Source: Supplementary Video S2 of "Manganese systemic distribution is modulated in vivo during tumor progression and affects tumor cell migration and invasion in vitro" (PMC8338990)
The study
The authors measure manganese in tissues of tumour-bearing mice, and test in culture how added manganese, and sulfated polysaccharides such as heparin, bear on the behaviour of tumour cells.

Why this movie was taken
It is one of four time-lapse films of a wound healing (scratch) assay with Lewis lung carcinoma (LLC) cells, a mouse tumour line. The others show untreated control cells, heparin-treated cells, and cells given both treatments. Here the cells were kept for 1 h in medium with 5 µM MnCl2, then rinsed; a cell-free gap was scraped with a pipette tip, the debris was rinsed off, and filming went on in regular medium without heparin. Single panel, greyscale transmitted light, no fluorescent marker. The methods give one image every 2 min for 24 h, but the file has about 480 distinct frames, so the exact span filmed is unsure. No clock or scale bar is visible.

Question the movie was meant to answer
After a brief manganese exposure, how do the cells behave around the gap over time, do they move singly or in groups, and how fast?

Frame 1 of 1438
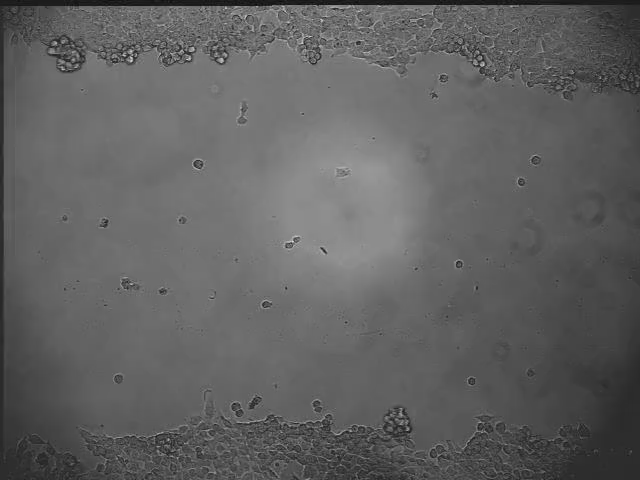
Two sheets of Lewis lung carcinoma cells face each other across bare plastic, and the scrape has just taken away the neighbours that held their edge cells in place. In wounded cultures generally, an edge cell freed on one side pushes out an actin-driven lamellipodium, grips the substrate through integrins and pulls forward; it advances with its sheet if cell-cell adhesions hold, or alone if they give way. Manganese bears on this because Mn2+ binds the integrin metal sites and favours their high-affinity state, though it also serves enzymes, including Golgi glycosyltransferases. The cells had it for only 1 h before rinsing, so the film tests whether a brief dose leaves a lasting effect on how they move.

For now the sheets have barely responded. Behind both margins the cells are packed and mostly flattened, while the margins carry grape-like clusters of rounded, refractile cells, probably peeled up and heaped by the tip. A few edge cells already taper into the gap. Scattered round cells lie in the gap, probably left or resettled after scraping; whether they are alive is not yet clear. One is flat and angular and one pair is elongated, so some are evidently attached. These strays matter: later single cells in the gap need not have left the sheets.

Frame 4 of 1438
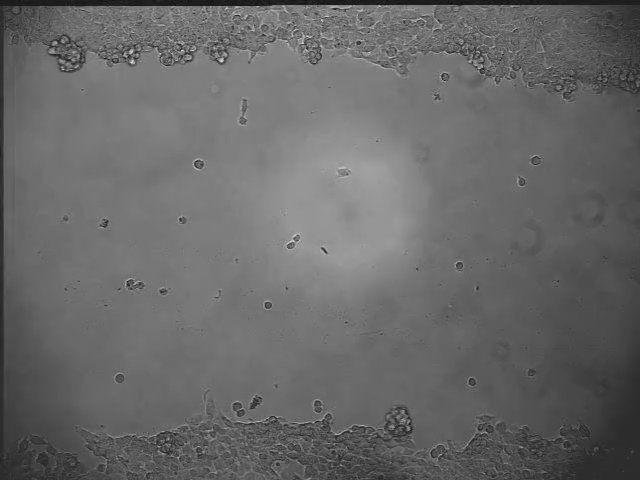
The sheets have not begun to close the gap. This interval spans about one new image, probably a few minutes, and both margins keep their outline, with the heaped round cells still sitting on them. That is too short for edge cells to build adhesions and drag themselves a visible distance, so it says nothing yet about manganese.

The attached strays already look active. In the elongated pair, the cell nearer the upper sheet looks longer and smoother while its partner draws in to a more compact shape. The flat, angular cell in mid-gap shifts its outline without travelling. Such quick changes suggest actin remodelling and contraction in living cells, though one step cannot separate them from small focus changes. Most rounded strays stay round and in place; a few shift or turn slightly, as loosely held cells could do by passive drift, so these shifts should not be counted as migration.

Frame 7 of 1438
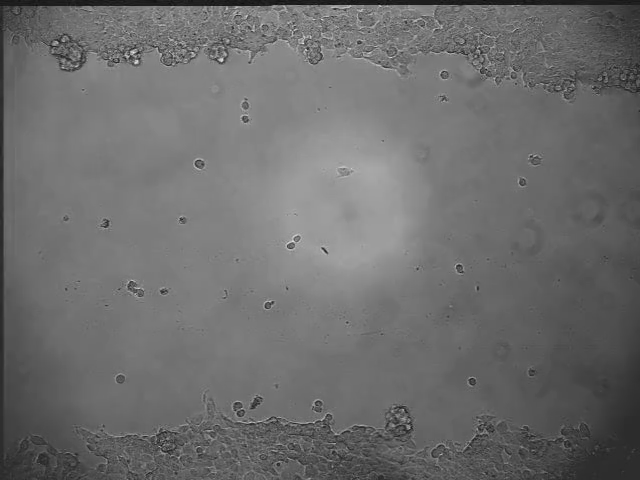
The stray cells are changing shape within minutes while the sheets still hold their positions. In the pair near the upper sheet, the elongated cell has pulled in to a rounded body, leaving a clear space between it and its partner. The stretch noted earlier was therefore brief, and it is weak evidence for firm attachment. Losing a grip and recoiling under cortical tension would act this fast; rounding for division or early death is also possible.

Several round strays now carry small bumps: one in the lower middle of the gap, one to its right, and one nearer the upper sheet. The first also bore a bump at the start and was smooth in between, and such rapid coming and going favours blebs, where actomyosin pressure pushes membrane off the cortex, over spreading protrusions; a cell turning over could look similar. The flat mid-gap cell sharpens one end but stays put, so it remodels its edge without net travel.

No edge cell has visibly advanced or left its sheet.

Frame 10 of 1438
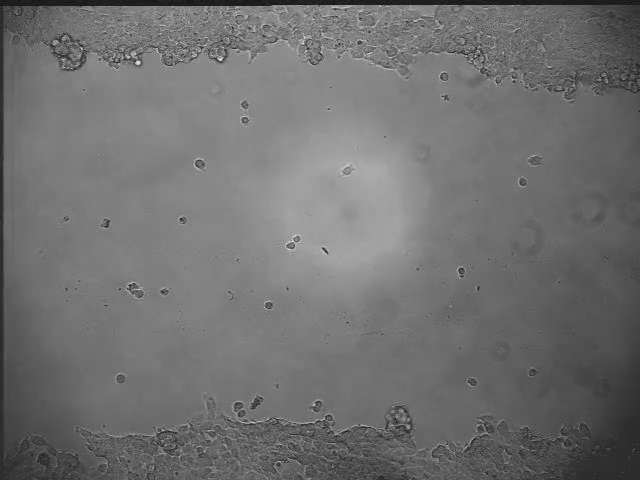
The stray cells are the first to use the bare plastic, while both sheets hold their margins. The flat mid-gap cell has drawn its body into a compact oval, with a thin tail on one side and small protrusions on the other, pointing toward the upper sheet. Its body has shifted less than one cell width. This is probably actomyosin contraction pulling against remaining adhesions; it could start a step or just be partial retraction, so it is not yet migration.

Near the right of the gap, a knobbly cell has lengthened into a flatter, pointed shape, and the lone round cell below the upper sheet has put out a small spike. Both look like early spreading, in which actin protrusions find anchorage. By contrast, the bump on the lower mid-gap cell has gone within minutes, which favours a bleb that retracted over a spreading protrusion.

Without untreated cells alongside, none of this can be credited to manganese.

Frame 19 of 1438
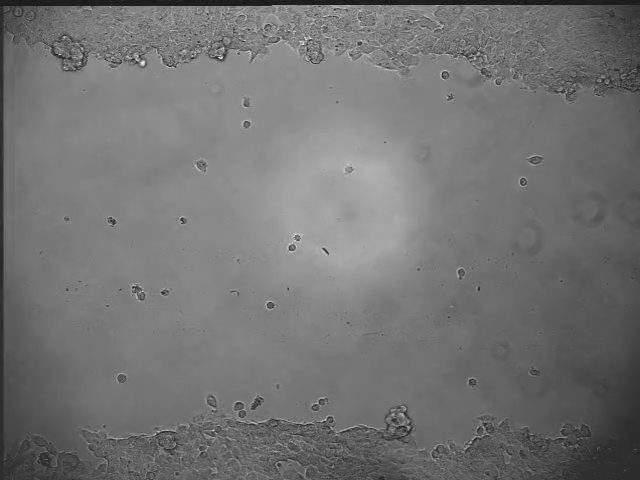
Individual cells are starting to grip the plastic, while neither sheet has visibly closed the gap. Near the right of the gap, the knobbly cell has smoothed into a flat spindle, and the once-round cell with the small spike has broadened into an angular shape; both fit continued spreading, with actin protrusions anchored by adhesions. The mid-gap cell has instead lost its tail and rounded up with short spikes almost in place, so its earlier change now reads as retraction, not a step.

At the lower margin, a tapered edge cell has gathered its body into a teardrop at the tip of its projection, still close to the sheet. Contraction pulling its body toward a forward grip could do this, but so could partial detachment, so it is only a candidate for leaving alone.

The pair below the upper sheet has drawn apart, and the nearer cell looks angular. They may be daughters separating after division, though no division was seen.

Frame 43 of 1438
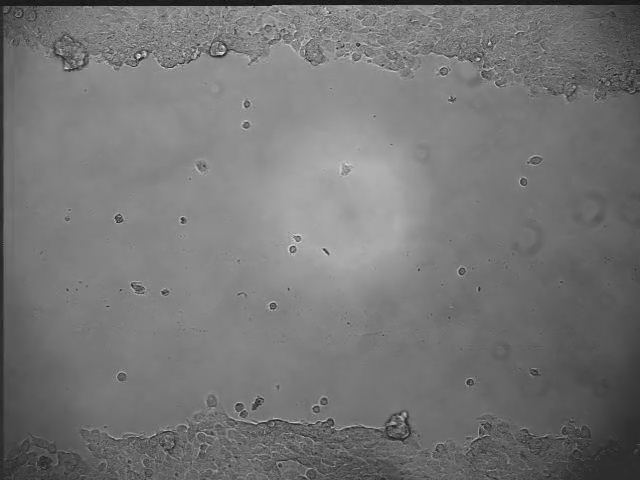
The heaped cells on both margins are pulling together into tighter masses rather than dispersing. The largest lower cluster and the two big ones on the upper margin have lost their grape-like outlines, as the boundaries between their cells become less distinct. Growing cell-cell contacts and cortical contraction could do this, though a change of focus may exaggerate it. These cells evidently still cohere.

The teardrop cell at the lower margin has become broad and pale without moving away, which fits spreading on the plastic and weakens its case as a cell leaving alone. Along the upper margin, small lobes have broadened, but neither sheet has advanced clearly.

Among the strays, the mid-gap cell has spread again to an angular shape, so it alternates between gripping and retracting with little net travel. Two touching cells in the left of the gap have become one compact, elongated body. A lobed cell above them rounded up while its body moved a little over half a cell diameter across a few images, then paused. Together with a similar small shift earlier, this is a stepwise creep, though rolling on a loose attachment remains possible.

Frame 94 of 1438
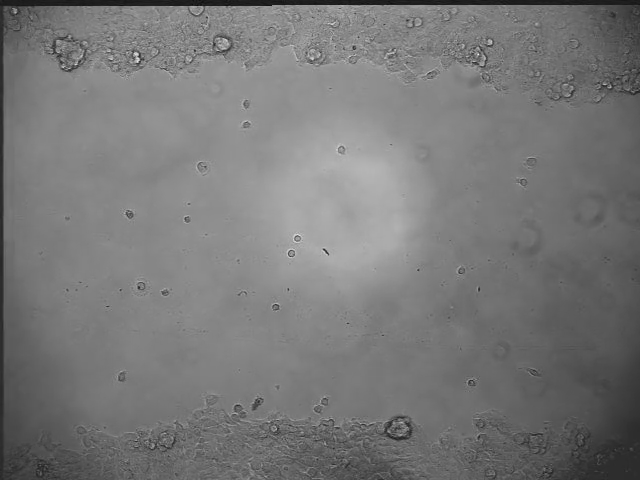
The edge cells are now flattening onto the plastic. The lower sheet's thick, refractile rim has become a thin, ragged border, and parts of the upper margin have put out low lobes. This fits lamellipodial spreading and a curled edge settling, and gives at most a small advance, with the edge cells still joined. The large heaps stay in place, some now behind the thin border, so flatter cells appear to be extending past or beneath them.

The mid-gap cell makes its first clear net movement: it tapers toward the upper sheet, shifts about two cell diameters, then rounds up and stops. Protrusion, contraction and rear release would produce this, so my earlier "little net travel" no longer holds. The left-hand stray also gains about one diameter along the gap while staying compact. A round stray beside the upper sheet spreads into a spindle and appears to touch the margin, so strays can probably join the sheet.

Spreading remains reversible: one spindle on the right rounds up while another lengthens. More round cells stand out within the upper sheet; mitotic rounding is possible, but a focus shift may reveal them.

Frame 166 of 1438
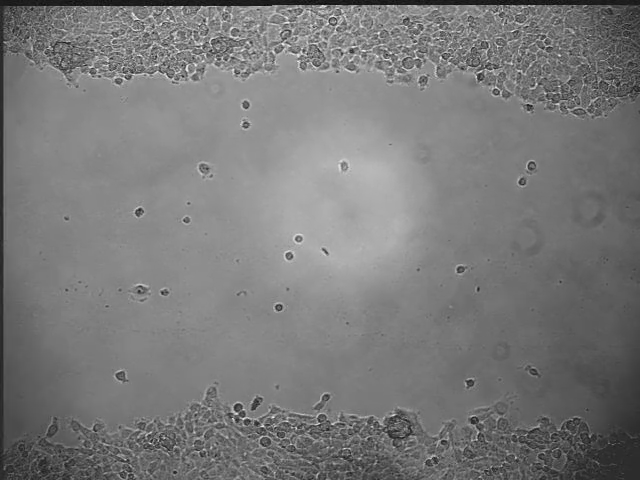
The edge cells are beginning to protrude into the gap while their sheets hold together. Tapered cells now point out from the lower margin, most clearly at its left end, and on the upper margin several cells bulge out and a deep notch narrows. Actin-driven protrusion with retained cell-cell contacts probably explains this. Net advance is at most about one cell width, and no cell has clearly left either sheet. The abrupt cobblestone look of both sheets comes from a change of focus, so my earlier reading of a flattened rim is less secure.

The strays move alone. The cell below the upper sheet turns back, drifting gradually almost two cell diameters away from it in probably about an hour; with its earlier move toward the sheet, this suggests crawling with little directional persistence. A left-hand stray shifts about one diameter along the gap. Others spread in place, one into a broad flat skirt, while the flat cell on the right rounds up, so adhesion remains reversible.

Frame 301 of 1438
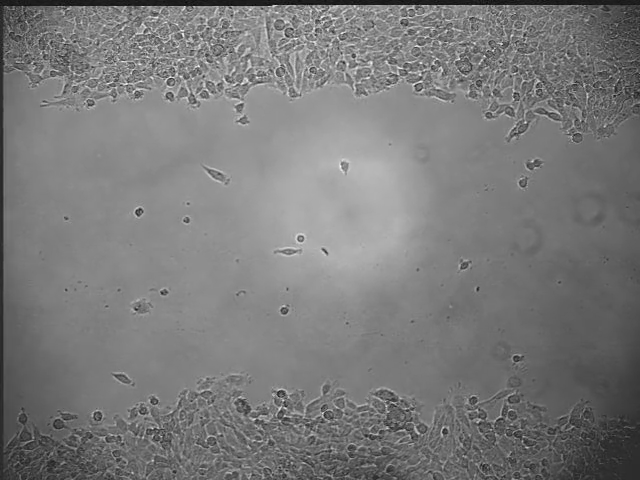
Both sheets are now advancing as groups, the first clear collective movement into the gap. Over probably 1.5 to 2 h, the upper margin gained roughly two round-cell diameters along most of its length; the lower gained less and less evenly. Just behind the upper edge, and in a fan within the lower sheet, cells have stretched toward the gap. This suggests that front cells pull on neighbours through retained contacts, though crowding behind could also push. The big heap on the lower margin has loosened, probably feeding cells into the spreading layer, so its earlier tightening was temporary. Spindle cells jut from both ends of the upper margin but remain connected.

A stray has probably divided. The right-hand cell below the upper sheet became a large smooth sphere, elongated, pinched in the middle and is now two cells still in contact. This sequence fits mitotic rounding and cytokinesis, so at least one stray is alive and cycling, and cell number in the gap can rise without departures from the sheets.

Strays still crawl singly. The one left of centre polarised, with a broad front and tapering tail, and shifted about one diameter away from the upper sheet. Another round cell became a spindle with little travel, and a stray near the right of the lower sheet reached its margin. Manganese's contribution still needs the control film.

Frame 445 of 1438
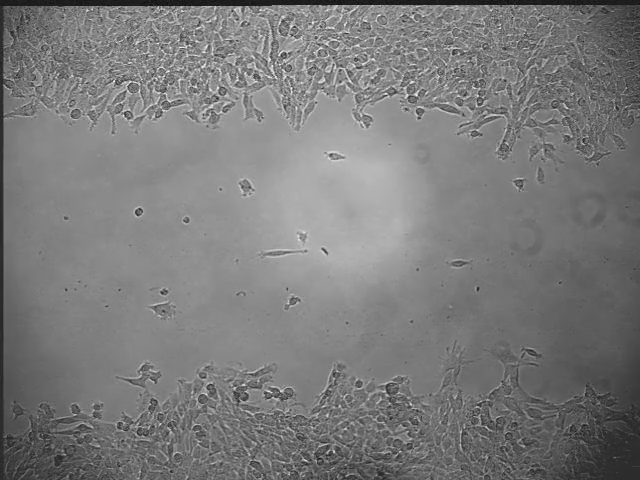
Both sheets are now advancing as finger-like groups instead of even fronts. Over probably 1.5 to 2.5 h, the upper margin gained roughly one to three round-cell diameters, and its front cells stretched into tapered bundles, most clearly in the centre and toward the right. The lower sheet sent out narrower projections; the one toward the right ends in a broad lamella on a stretched stalk, with gaps opening beside it. This suggests that protruding front cells pull followers through retained contacts, and that cohesion is loose enough for the tissue to stretch open. Leader-cell identity is a guess.

The upper sheet has reached the small chain that dangled ahead of it, and a left-hand spindle has met cells protruding from the lower margin. The two right-hand daughter cells flattened and drew apart; one met the upper front while the other stayed free as a spindle, so cells born in the gap can join the sheet.

The stray left of centre stayed stretched, then shortened fairly quickly as its tail came in, shifting about three cell diameters overall: crawling with rear release. Another spindle nearly doubled in length almost in place. Two round cells on the left did not change in this interval, so they may be dead or unattached, though one of them had crept earlier.

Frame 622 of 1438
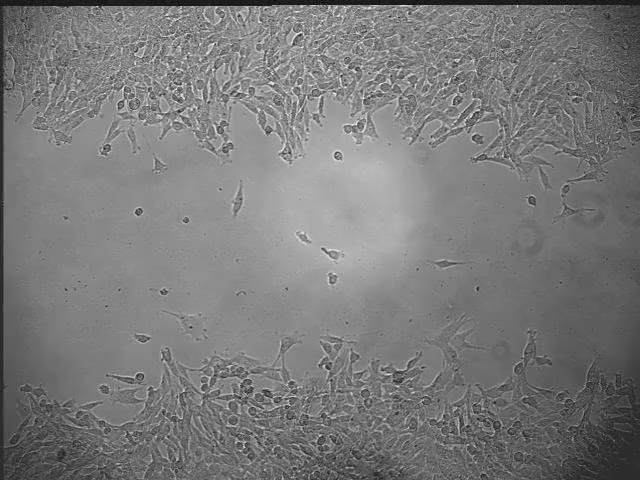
Cells are now leaving sheets that otherwise still advance together, the first clear single-cell departure. To the left of the central bundle on the upper margin, an edge cell stretched out, opened a broad front and moved clear of its neighbours, leaving a thin tail toward them. Its forward traction probably outpulled its cell-cell contacts. A compact cell has also separated from the chain off the left of the lower sheet, but that chain had met a stray, so its origin is unclear.

Over probably 2 to 3 h, the upper margin gained one to three round-cell diameters; its central bundle lengthened as followers stretched behind it. New lower fingers left bare pockets between them, fitting loose cohesion.

The long mid-gap spindle stayed stretched, then quickly collapsed into one end, as sudden rear release would do. A cell below it crawled about five diameters while mostly compact, so travel does not require full spreading. In the lower left of the gap, a stray with a broad fan-shaped front and a trailing tail glided about three diameters along the gap, the more classical form of crawling. The cell left of centre elongated and slid only one to two diameters.

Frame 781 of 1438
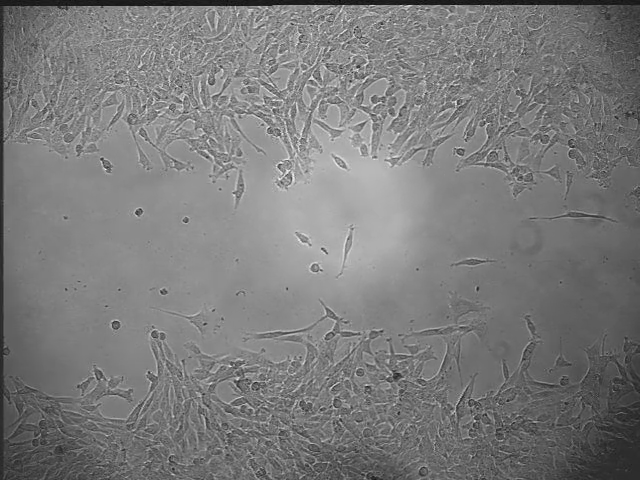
The sheets keep advancing as loosely joined networks, now with gaps opening inside them. Over probably 2 to 3 h, the central bundle of the upper sheet gained about two to three round-cell diameters while holes appeared behind it. This suggests that front cells pull faster than followers can fill in. Several lower-front cells have stretched along the gap instead of across it, so forward guidance seems weak there.

Leaving a sheet can be temporary. The edge cell I called departed no longer stands clear, as the upper margin has drawn level and apparently rejoined it. At the far right, a cell broke from the chain off the upper sheet and stretched into a long isolated spindle; the chain's origin remains unclear.

At the left lower fingertip, a cell rounded up, then two small round cells sat there: probably division, though cleavage was not seen. In mid-gap, the collapsed spindle stayed hooked by a short tail to a small dark rod, debris that has lain there from the start, then let go, rounded and re-spread along a different axis. Its neighbour crawled past, then rounded, still without a steady course.

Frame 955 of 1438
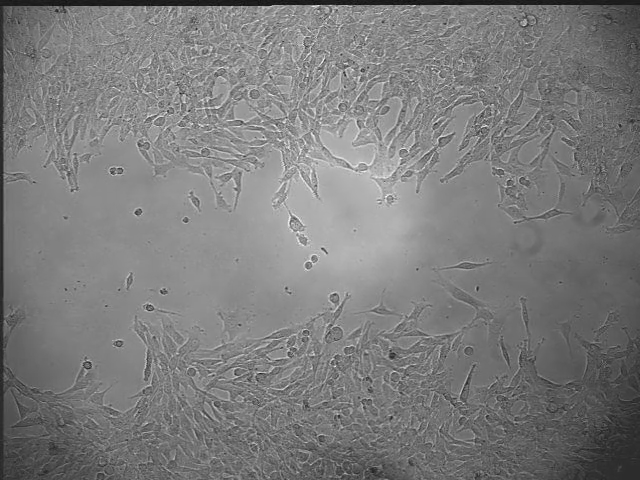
Cells are again dividing in the gap as well as crawling, while both sheets keep advancing. The small mid-gap cell beside the dark rod stretched, rounded up, pinched and became two touching round cells. A stray below the left of the upper sheet and another near the left lower fingers did much the same, so all three probably divided. Strays are thus viable and cycling, and rising numbers in the gap need not mean departures.

Single cells also act as stepping stones. Protrusions from two parts of the upper front met the spindle between them, forming a strand that encloses a bare pocket. The lead cell of the central bundle pulled ahead four or five round-cell diameters, now held by a thin tether and nearly touching a stray; traction is apparently outrunning cell-cell contact. The long spindle held still, then slid its body forward and drew in its tail fairly quickly, ending beside a lower finger. The isolated right-hand spindle seems to have rejoined the upper sheet.

Elsewhere the fronts gained roughly one to three diameters, unevenly.

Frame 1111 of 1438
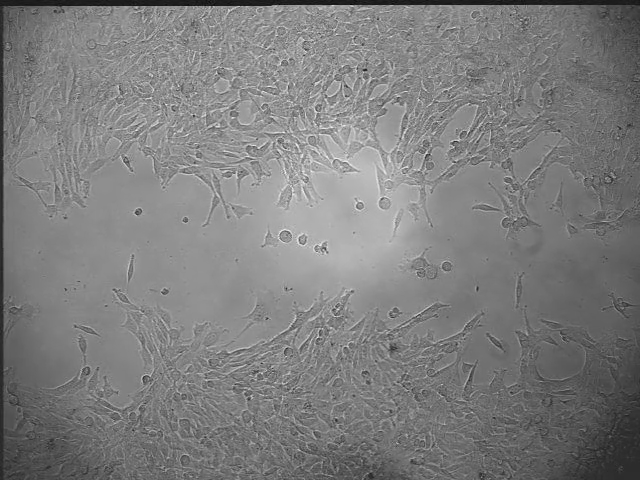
The advancing fingers are now shedding cells faster than the gap is closing. From the lower sheet, a long cell pushed a broad, ruffled front into mid-gap while its rear strand stretched back to two trailing cells. The strand then let go at its rear and snapped forward between two successive images, and both trailing cells landed against the front cell about six cell diameters on, rounded up. Built-up contractile tension and sudden adhesion failure would explain this slow-then-fast sequence; the followers were carried, so cell-cell contact held while grip on the plastic gave way. Another round cell beside this small island is the nearby spindle after rounding up.

On the upper front, a narrow stalk lengthened by several cell diameters before its tip broke up: one cell turned sideways, detached and rounded, while another spindle now lies free. The central bundle's lead cell lost its tether about midway but travelled little before rounding, and the next tip cell of that bundle then broke off beside it. Lost cell-cell grip thus does not guarantee fast migration.

The strand around the upper pocket parted, so that stepping stone was temporary; a similar bridge now encloses a pocket in the lower sheet at the right. Elsewhere the fronts averaged less than one diameter, well below earlier intervals.

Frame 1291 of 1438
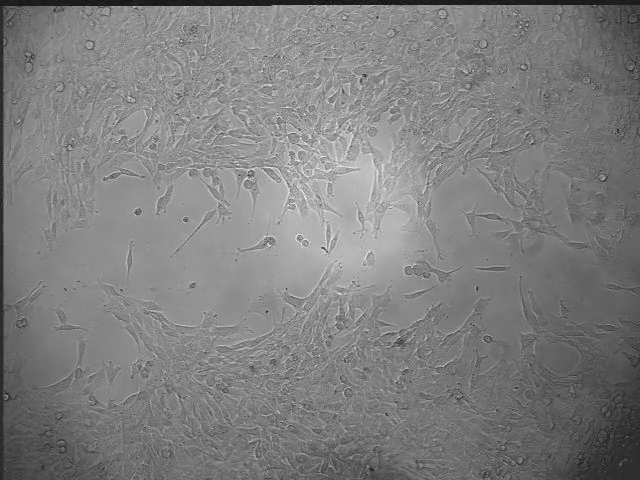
Detached cells are mostly being replenished and reconnected, while fingers from the two sheets draw closer at the centre. Over probably 2 to 3 h, the round cell beside the mid-gap island became a touching pair, then stretched apart on a thin bridge into two spindles: probably division. One daughter seems to have joined the island, whose spread cell had briefly rounded up. The large round cell left on the upper stalk was likewise replaced by two, so its rounding now reads as mitosis. One of these extended down the lengthening stalk, and a tip cell was then left alone in the gap. A small round cell left of centre has just pinched into two lobes.

The central lower finger gained two to three round-cell diameters. The pair born beside the dark rod has spread into two spindles, which now nearly link that finger to the upper front, so division in the gap is supplying the stepping stones.

The left of the gap stays wide. There the tip cell of an upper finger detached and stretched into a spindle about six diameters long, so shedding continues. Several pockets within the upper sheet narrowed, so followers can catch up with the front. Two round cells on the left remain inert, consistent with death or poor attachment.

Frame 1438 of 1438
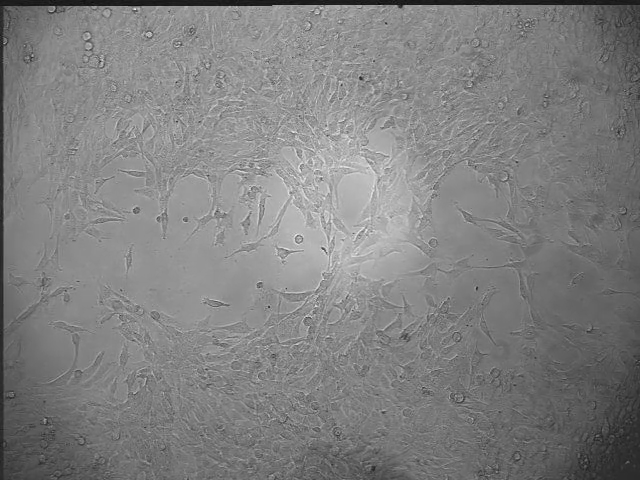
The two sheets have now joined at the centre, so the wound is closing by bridges between fingers rather than along an even front. The central lower finger met the spindle below the upper stalk early in this interval, probably 1.5 to 2.5 h long. Cells, including the lone tip cell, then thickened the link, and it lasted to the end, unlike the earlier bridge that parted. New cell-cell contacts probably stabilise it while traction stretches cells along it.

The mid-gap island spread and was drawn into a second strand, which joins the upper sheet to a chain rising from the lower right. These bridges enclose bare pockets; the older pocket in the lower right sheet has narrowed but is still open. Left of centre, the long-rounded lead cell became lobed and drew apart into spindles on a thin bridge, a probable late division, and one spindle rejoined an upper finger. The small cell that had pinched in two shows a single round outline again, so cytokinesis may have failed, or one daughter may lie over the other. The left gap remains open.

Overall, these cells advance mainly as loose groups, with single cells leaving, dividing and rejoining. Untreated cells filmed the same way also move mainly in groups but close the gap more slowly; one film each cannot prove that manganese is the cause.

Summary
Scraping gave the edge cells of two LLC sheets free plastic to move onto. These cells probably protrude by actin assembly, grip through integrins and pull neighbours through loose contacts. Times assume the file spans 16 to 24 h. Stray cells in the gap reshaped within minutes and spread reversibly, while the sheets hardly advanced until frame 166 (about 2 to 3 h). By frame 301 (3 to 5 h) both margins had moved forward as groups, and a stray had probably divided in the gap. The margins then broke into fingers, and by frame 781 (9 to 13 h) their cells had stretched into networks with holes behind the front. Single cells left from about frame 622 (7 to 10 h); some rejoined, and others reached the opposite cells as stepping stones. After frame 955 the fronts slowed while fingers shed cells. Between frames 1291 and 1438 (from 14 to 22 h until the end), fingers and strays, some born in the gap, joined into lasting bridges at the centre, enclosing bare pockets, while the left stayed open.

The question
Largely answered. After brief manganese exposure the cells advance mainly as loose groups: even fronts at frame 301, fingers at 445, networks at 781 and bridges at 1438. Single cells also crawl, first as strays (frames 94 to 622), later as cells leaving the sheets (622, 1111), often with little directional persistence. By frame 781 the fronts had gained roughly 8 (lower) to 10 (upper) round-cell diameters, so about 0.6 to 1.2 diameters per hour, faster at finger tips; between frames 955 and 1111 they averaged less than one diameter. Single cells moved in bursts between pauses, up to about five diameters in 2 to 3 h. Without a scale or certain frame timing, absolute speed is unknown.

In the untreated film the cells also advance mainly as connected groups and later shed single cells. By frame 781 the gap had narrowed about half as much as here (roughly 10 against 18 diameters, both fronts together), and it was still open throughout at the end. This fits faster closure after manganese, but it is one film each, with different contrast, a wider starting gap and different strays, so cause is not shown.

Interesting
Strays help close the wound. They spread, probably divide and become links between fingers (frames 301, 955, 1291, 1438); the spindles of the first lasting bridge descend from a pair born in the gap. In the untreated film most strays stayed round and in place. I am fairly sure of the linking, less sure how much it matters. Tracking lineages with nuclear labels, blocking division and rinsing away strays would test it.

Holes open behind advancing fronts, and many later narrow (frames 781, 1291). Traction may exceed cell-cell adhesion, perhaps reflecting weak or unstable cadherin contacts; LLC variants range from tightly attached, cobblestone-like cells to spindle-shaped ones (PMC4260188). The holes are clear; the cause is a guess. Traction force maps, cadherin staining and mild myosin inhibition would test it.

Several cells stretch slowly, then lose the tail abruptly (frames 622, 1111); in one case two trailing cells were snapped about six diameters forward between successive images. Rear adhesion release may limit their speed, and longer-lived integrin activation could delay it. Mn2+ does promote integrin ligand binding (PMC3792891), but whether a rinsed 1 h dose lasts is unknown. The sequence is clear in a few cells; the mechanism is speculative. Adhesion reporters, integrin-blocking antibodies and comparison of stretch times with the control film would test it.

